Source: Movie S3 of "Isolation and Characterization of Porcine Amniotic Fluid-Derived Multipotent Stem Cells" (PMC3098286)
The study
The authors collect amniotic fluid from pregnant gilts at day 35 of gestation, grow out the fibroblast-like cells (called pAF-MSCs), check their markers, and test what they become under different culture conditions, including media meant to direct them towards heart muscle. The cardiac media contain vitamin C, 5-aza, or both.

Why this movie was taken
The authors tried cardiac induction in two ways, through suspended cell aggregates (embryoid bodies) and directly in a flat monolayer. This movie belongs to the monolayer method. The exact medium and day of induction are not stated for this movie. It is a single-panel view that appears to be transmitted light, with no fluorescent marker described, so grey levels do not report any specific molecule. The first frame is blank grey, and many frames are duplicates (about 402 distinct of 803). No clock, frame interval or scale bar is given.

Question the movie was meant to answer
How do cells in the induced monolayer behave over the recording; do any move or change shape, which ones, and with what pattern in time?

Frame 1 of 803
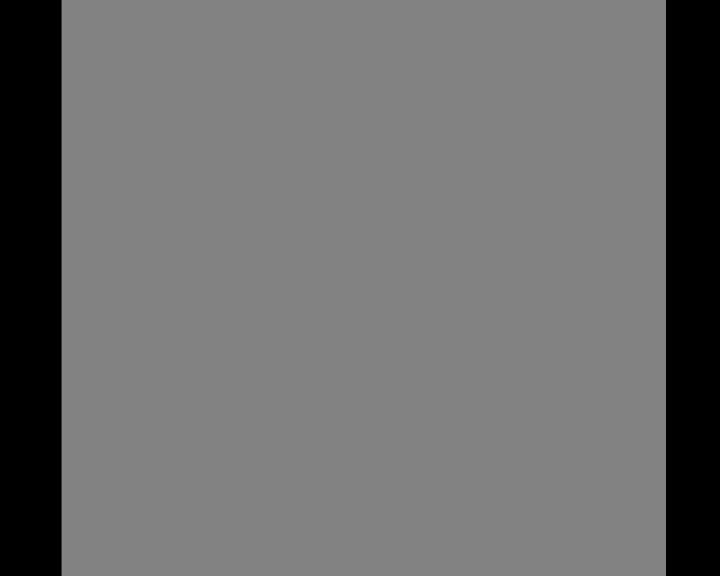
The system is a flat culture of mesenchymal stem-like cells grown out of pig amniotic fluid at day 35 of gestation. Such cells normally spread as fibroblast-like spindles, anchored to the dish by focal adhesions and tensed by actin-myosin stress fibres; they crawl and reshape slowly, over minutes to hours. Cardiac induction tries to replace that behaviour with a muscle programme. 5-aza blocks DNA methyltransferases and can reopen silenced genes, while vitamin C probably helps through collagen production and chromatin-modifying enzymes; which of them these cells received is not stated.

A working cardiomyocyte would need excitable membrane, calcium release from internal stores and organised sarcomeres, and would then shorten and relax repeatedly, pulling on attached neighbours. The movie therefore probes whether any cell in the monolayer moves, and whether that movement is rhythmic and reversible like a beat, or slow and one-way like crawling or retraction. Even rhythmic motion would not by itself prove cardiac identity, and passive drift must be excluded.

The state of the culture is still unknown: this opening frame is uniformly blank, showing no cell edges, nuclei or gaps, so it says nothing about density, shape or contraction and cannot serve as a resting baseline.

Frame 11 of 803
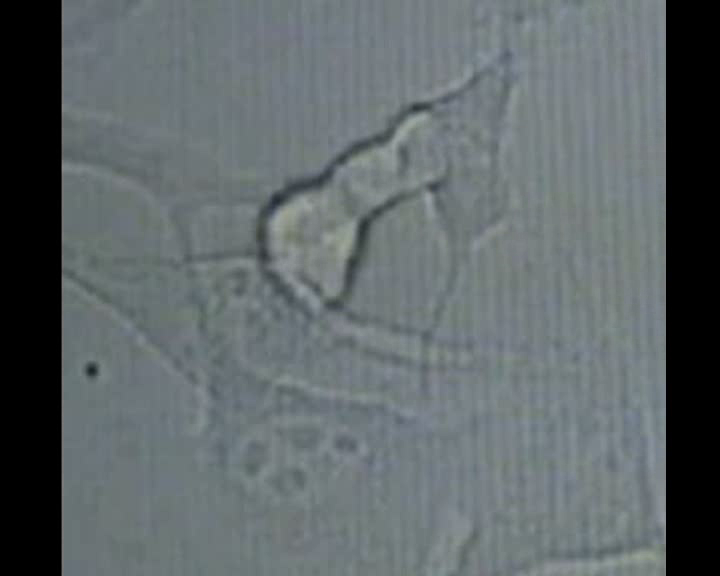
The culture holds two kinds of cell shape: broad, thin cells spread flat on the dish, and one thick cell among them that has drawn much of its volume into a tall, lobed body. The thick cell bends light strongly at its steep sides, giving it a bright interior and dark rim, while its far end thins into a wedge-shaped sheet that probably still grips the dish. The flat neighbours show only faint borders; one contains an oval with several dark spots, probably a nucleus with prominent nucleoli.

Fine strands and inward-curving edges run from the thick cell towards its neighbours, a shape expected where actin-myosin tension pulls between anchored points. Such a compact body could belong to a contractile cell, but also to one partly detaching, rounding up or dying. The cells appeared because the picture came on, not because they moved, so this is the first usable baseline and shows no contraction yet.

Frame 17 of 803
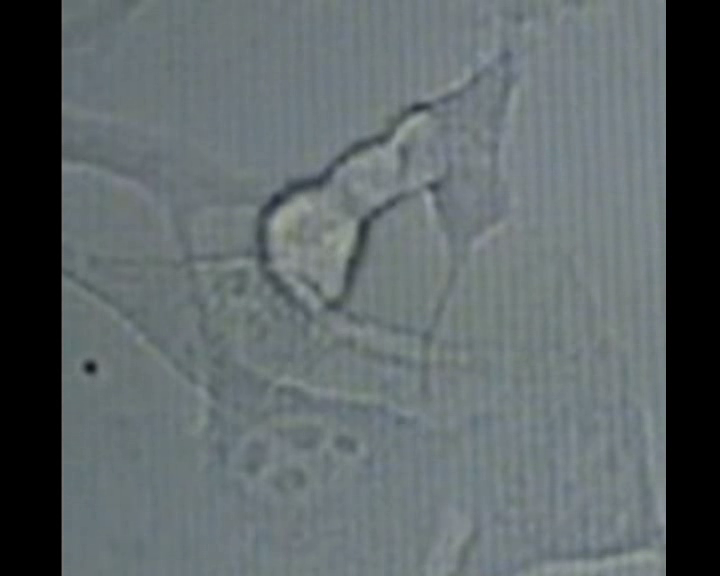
The thick cell holds its shape across these few frames: its lobed body neither shortens nor bulges, and its wedge-shaped far end stays where it was. The strands running to its neighbours do not bend, slacken or shift, and the spotted, probable nucleus in the flat cell keeps its place, so nothing is visibly tugging on the surrounding layer. Faint differences along the flat cells' borders are no larger than the picture flicker.

The cell is therefore either at rest or under steady tension, with actin-myosin pull balanced by its attachments; a still shape cannot separate these. Slow crawling or rounding up would also be invisible over so short a stretch. If this cell does beat, the interval probably falls in a pause between contractions, but no beat has been seen yet. What it offers is a stable resting outline against which any later shortening can be judged.

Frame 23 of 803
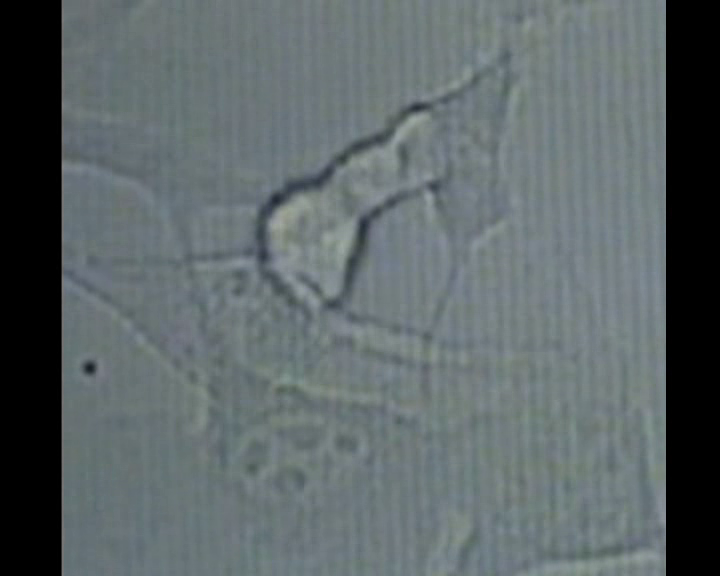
The thick cell still does not contract: its lobed body, its wedge-shaped far end and the thin forked process running from that sheet towards the flat neighbour all keep their positions, and the neighbour's spotted, probable nucleus is not displaced. The thin process would be a sensitive indicator, because a slender, compliant strand should bend or shift before the bulky body visibly shortened. Its unchanged curve therefore argues against even a weak twitch here, although a movement smaller than the picture's grain could be missed.

The quiet stretch now runs from the first clear view to this point, which fits either a non-beating cell held by its attachments or a pause between widely spaced contractions. Without a known frame interval, it cannot be turned into a beat rate or used to rule beating out.

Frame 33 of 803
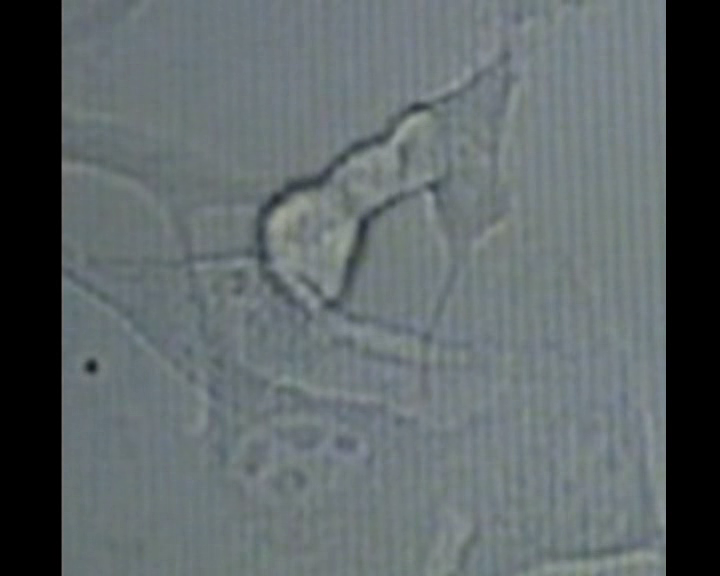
The culture stays mechanically quiet: the thick cell neither shortens nor relaxes, and the forked process from its wedge-shaped sheet meets the elongated edge of the flat neighbour at the same point and angle throughout. That junction is where a pull from the thick cell should reach the neighbour, so its fixed position suggests that no detectable pulse of force passed between them, although a twitch too brief or too small for this picture could be missed. The flat cell's border fades slightly beyond the junction, but only against the picture's striping, so this is not evidence of retraction.

The thick cell and its neighbours also keep their spacing, so drift is negligible here and a later shift of one cell against the others could be read as real movement. The quiet stretch still covers only a small part of the recording, leaving both a non-beating cell and a long pause possible.

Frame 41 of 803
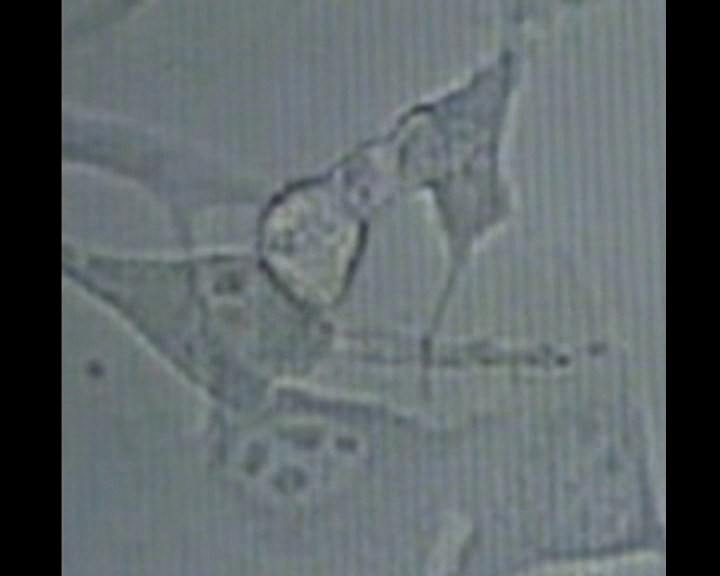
The thick cell has not contracted. Its rounded end, wedge-shaped sheet and forked process keep their positions, while edge contrast changes in every cell at once, which points to refocusing, probably nearer the dish, rather than a response of the layer.

The new plane shows how the cells are built. The thick cell's height is concentrated in its rounded end; a lower neck, holding a small oval with a dark dot that is probably a nucleus and nucleolus, joins it to a granular, spread sheet. The neighbour beneath is a broad, tapering cell with dark inclusions, perhaps nucleoli. The strand the forked process meets continues well past the junction as a beaded process, so its earlier fading was loss of focus. The beads could be organelles or varicosities along a thin extension, or residue left by a retracting one.

Resting shape must now be judged from this plane, since the lost dark rim at the neck could be mistaken for thinning.

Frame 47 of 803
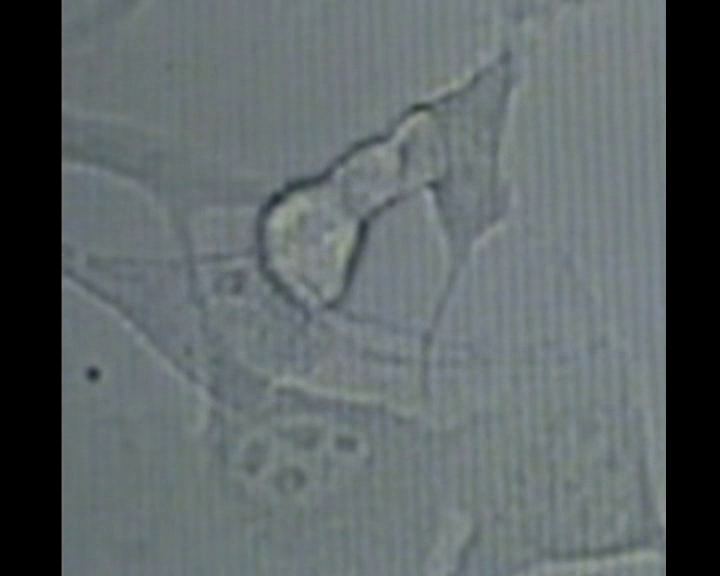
The thick cell stays uncontracted as the focus returns to a level close to the earlier one: its rounded end, the point of its sheet and the fork of its process sit where they did. The dark rim is restored along the neck while the oval and the neighbour's beads fade together, so none of these changes reflects swelling, nuclear movement or retraction.

Losing and regaining the rim without any change in outline confirms that its earlier loss was optical. The neck also looks less flat than I suggested: its continuous rim and the seams on either side make it a raised lobe between the rounded end and the sheet. The seams could be folds in one cell kept partly rounded by cortical actin-myosin tension, or boundaries between closely attached cells, so calling this a single cell is provisional. If there are several, a later beat might move one lobe before another.

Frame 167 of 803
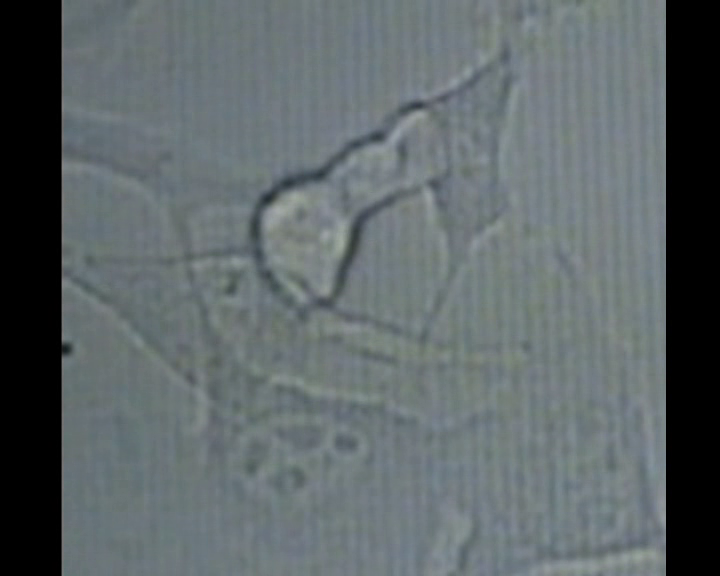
The thick cell's rounded end is shifting slowly away from its spread sheet, and the neighbour beneath goes with it. Both flanks of the rounded end, the strand on that side and the dark inclusion inside the neighbour have moved the same way by similar small amounts, building up smoothly rather than in a jump. The wedge-shaped sheet moves much less and the spotted, probable nucleus barely at all, so stage drift does not explain the shift. The rounded end probably moves more freely because it is raised and loosely attached, while adhesions hold the sheet.

When the focus briefly drops near frame 125, the neighbour's beaded process reappears, and its outermost bead lies closer to the fork than it did in the same plane at frame 41, by about a fifth of the rounded end's width. The process is therefore being withdrawn, probably by actin-myosin as distal adhesions let go. No shortening and recovery appears in the rounded end or neck, so a beat is not the cause. The loose particle has drifted the same way, but much farther and less steadily, so a slow push from the medium is not yet ruled out.

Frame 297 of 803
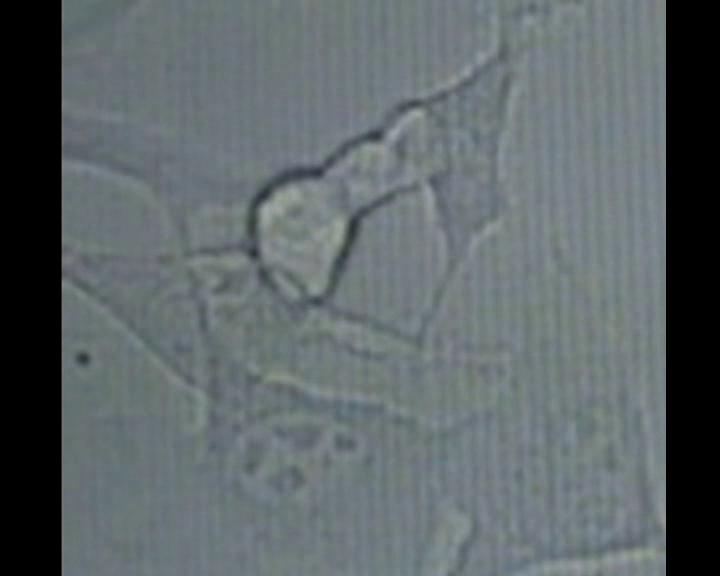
The neighbour under the thick cell is moving as a whole while its tail is drawn in. When the focus drops near frame 211, it shows itself as a dense, triangular body whose upper border is the strand reaching the thick cell, and whose tapering end continues as the beaded process. The outermost bead again lies closer to the fork than it did near frame 125, and the neighbour's opposite border has crept slightly outward, away from the fork. Slow crawling, with the rear pulled in by actin-myosin as adhesions let go, would fit.

The thick cell's rounded end has edged farther from its sheet at nearly the same pace as before, and the neighbour's dark inclusion has kept up with it, so the two still travel together. The loose particle meanwhile turned back towards the layer without altering this shift, which argues against a push from the medium. The spotted nucleus stays almost still. The neck and lobes keep their arrangement, the fork still meets the process, and no lobe shortens and recovers. The change is slow remodelling, not a beat.

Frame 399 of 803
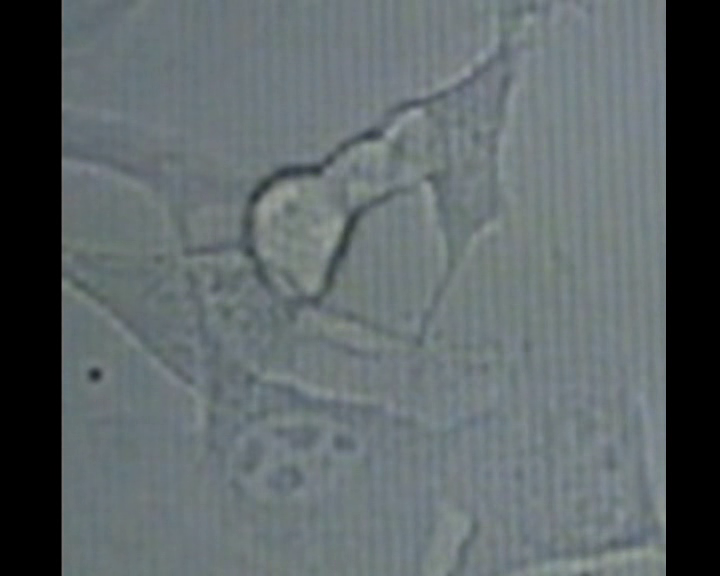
The thick cell is still leaning slowly rather than beating. Its rounded end sits slightly farther from the anchored sheet than before, and the strand on that side has shifted with it, while the spotted, probable nucleus and the sheet's outline move much less. The offset builds up gradually, and the rounded end, neck lobes and strand show no shortening and recovery. An unattached particle nearby wanders in a different direction, which makes a simple push from moving medium less likely.

The neighbour beneath takes part in the shift: its inclusion keeps pace with the rounded end, so the neighbour may be carrying the thick cell along, or changes in tension or adhesion may move both. Brief drops in focus near frames 317 and 345 show the neighbour's outermost bead closer to the fork each time, so its tail is still being withdrawn, and steadily. The granules around what may be its nucleus now look clearer, but the flat layer's spotted nucleus sharpens too, so focus, not new material, probably explains that.

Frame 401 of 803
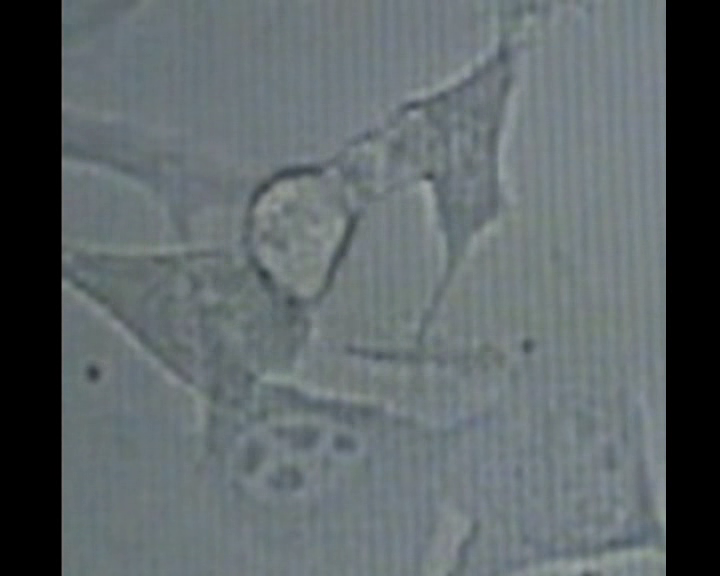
The thick cell has not contracted. Its rounded end, fork and spread sheet keep their outlines while the neck loses its dark rim, the strand to the flat neighbour changes contrast and granules sharpen across several cells, all in a single step. This repeats the earlier refocusing nearer the dish; a cut in the recording is possible, but sudden thinning of the neck is unlikely.

The lower plane shows the neighbour beneath as a dense, granular body tapering under the rounded end, which probably sits partly on top of it. Such overlap would help explain why the rounded end moves with this neighbour while the sheet stays anchored. The neighbour's process reappears as a separate dark, beaded line running past the fork. The gap between body and process could be a thin connection out of view or a real separation. The process still reaches beyond the fork, but its outermost bead is only about two thirds as far past it as at frame 41, in a similar plane. The tail has therefore been partly withdrawn, as expected if adhesions at its tip release one after another.

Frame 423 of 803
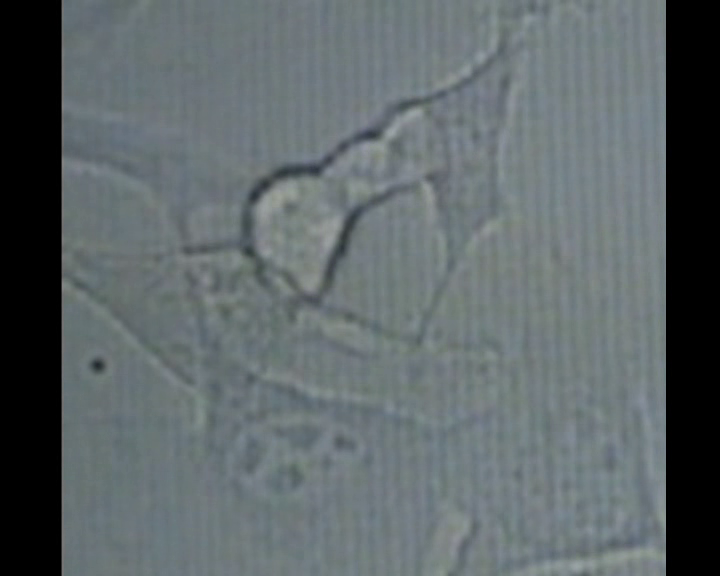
The thick cell stays uncontracted, and the layer around it holds still. Its dark rim returns along the neck in one step as the focus rises again, then the rounded end, neck lobes, fork and strand to the flat neighbour keep their positions. A nearby loose particle sits almost where it was across that step and afterwards only jitters, probably by Brownian motion, so a long cut is unlikely and the change is best read as refocusing.

In this plane, the elongated neighbour shows a continuous upper edge running from the tip of the rounded end to the fork and slightly past it, while its dark beads fade. This edge spans the gap I noted between body and process, so a thin connection is now likelier than separation. The rounded tip, fork and neighbour therefore appear to meet along one border, where a pull could be shared, yet no pulse of movement is visible there.

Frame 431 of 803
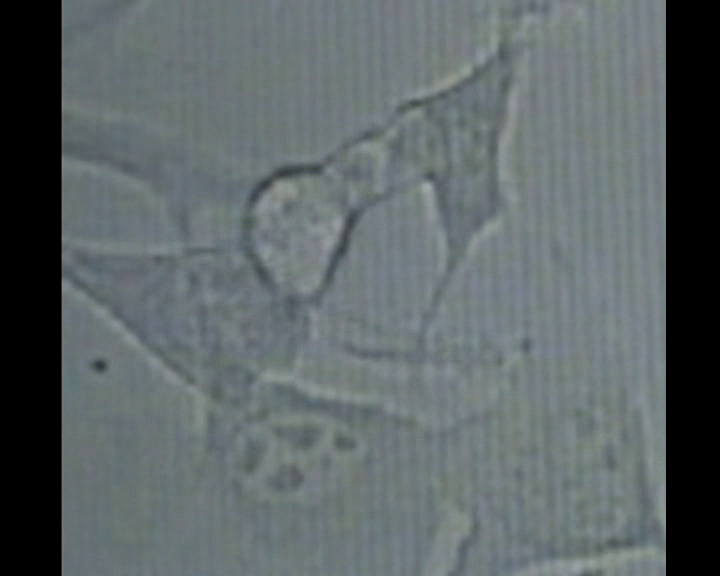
The thick cell still shows no contraction: its rounded end, the sheet's corners and the loose particle nearby keep their places while the focus drops towards the dish again. This time the neck's rim and the strand to the flat neighbour weaken through an intermediate step, so the change is optical, not a collapse of the neck.

The descent helps separate the layers. The rounded end's upper outline persists longest, as expected for its tallest part, while granules, probably organelles, appear inside it. As the neighbour's upper edge fades, its dark beaded line emerges slightly below that edge, towards the spotted nucleus. These are therefore probably different contours of one low process or two overlapping structures, and my earlier use of the upper edge to bridge the gap is weaker evidence for connection. The flat cell's spots sharpen without moving, consistent with several nucleoli, and show no tug through the layer.

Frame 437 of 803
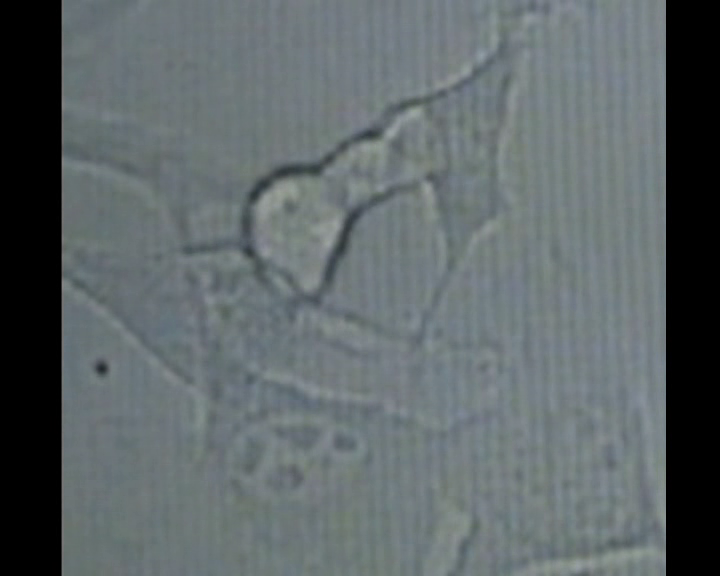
The thick cell remains uncontracted: the tip of its rounded end, its neck lobes and the fork keep their positions. As the focus rises again, its dark rim returns in one step and then holds steady. A dark spot inside the rounded end, perhaps a nucleolus or a dense vesicle, stays in place while the finer granules fade. It therefore serves as an internal marker, and its stillness argues against contents being squeezed toward the neck, as a contraction would probably do.

The higher plane also shows a second contour along the rounded end's lower flank, separated from its wall by a thin bright sliver and meeting it at the tip. It was already there at the first clear view and has persisted since, so it is a lasting feature of this contact. This contour seems to start where the strand arrives and to lead into the neighbour's upper edge toward the fork. The strand may thus be part of the neighbour's raised border pressed against the thick cell, rather than a process of the thick cell as I implied, though a membrane fold is also possible. The loose particle only jitters.

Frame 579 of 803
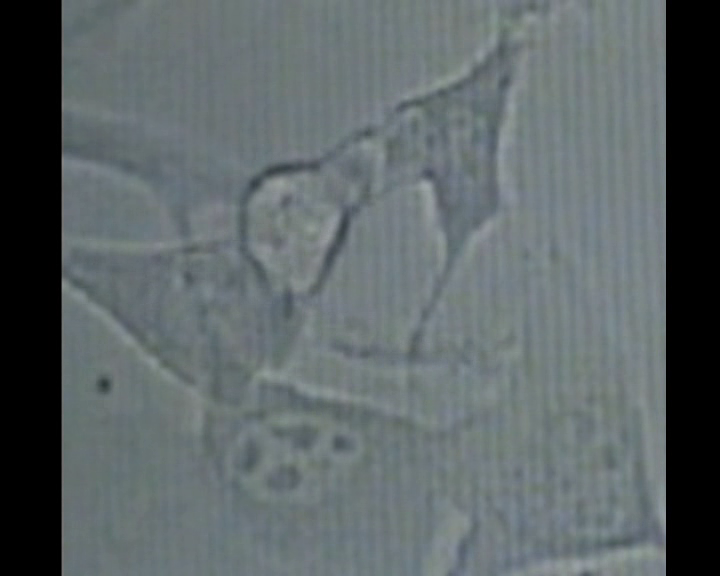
The thick cell's rounded end has continued its slow lean away from the sheet, without beating. Its outer wall, tip and dark internal spot have moved the same way, so the lobe travelled as a unit rather than having its contents squeezed. The shift accumulates steadily and does not reverse. The spotted nucleus stays nearly put and the loose particle has wandered differently, so neither field drift nor a simple push from the medium explains it.

The neighbour beneath keeps moving too: its far border has advanced slightly, and in the lower plane its outermost bead lies closer to the fork than at frame 431. Front and tail therefore move the same way, which suits a cell crawling and perhaps carrying the rounded end with it, though tension in the thick cell could contribute. In this plane the strand lines up with the flat neighbour's long border, supporting its origin there, while the neighbour's body and beaded line again look separate.

A short dark peg now shows beside the tip, perhaps a fold or retraction fibre where the lobe pulls on its neighbour, though focus may help reveal it. The neck's rim then fades gradually as focus falls.

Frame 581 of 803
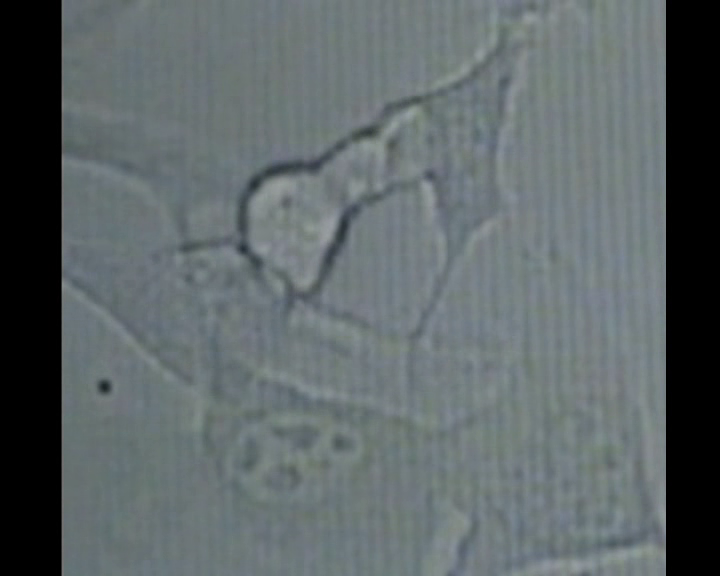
The thick cell does not contract here. Its neck regains a dark rim in a single step, but the dark spot inside its rounded end, the corners of its sheet and the loose particle beside the layer all keep their positions, so the focus has risen again and the neck has not swollen or tightened. Because the rounded end keeps the place it held just before, its slow lean neither advances nor reverses over this brief interval.

The change of plane adds to the picture of the contacts. Only the part of the strand nearest the thick cell stays sharp and dark, while its long continuation along the flat neighbour fades. That border therefore probably climbs from near the dish up the thick cell's flank, as a membrane edge held up by adhesion or tension would. The peg beside the tip now runs into the second contour along the lower flank, making a fold or raised edge of the neighbour likelier than the retraction fibre I suggested.

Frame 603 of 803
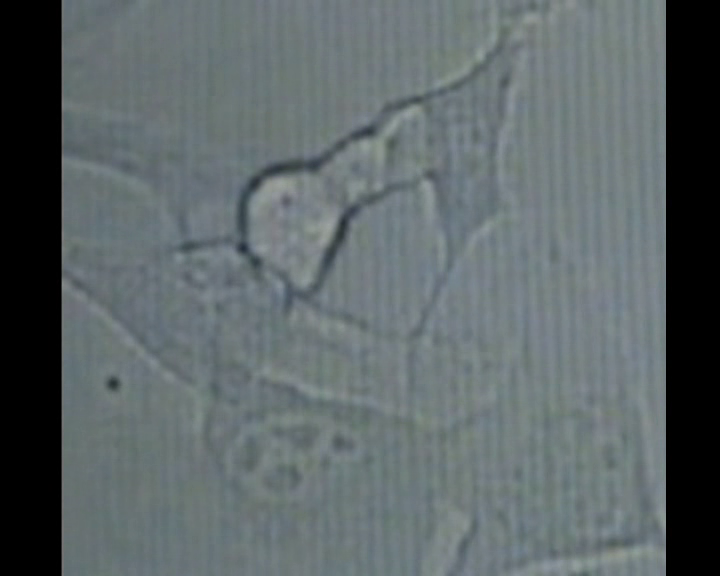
The thick cell holds its leaned posture without contracting. Its outer wall, the tip of its rounded end and the dark internal spot keep the same spacing, and the fork still meets the neighbour at the same point. The slow lean therefore makes no detectable progress here, as expected if cortical tension and adhesion are nearly balanced, or if the lean is too slow for so short a stretch.

The loose particle moves a short way towards the layer, mostly in the first half, then only jitters. Brownian motion or weak flow in the medium could carry it, but the rounded end and strand do not follow, so neither is being noticeably rocked by the fluid. The flat cell's spotted nucleus also stays put, excluding stage drift.

Small specks beyond the sheet, near the fork, change in clarity and arrangement. They could be organelles jostling in a very thin cell margin, but at this size they cannot be separated from picture grain.

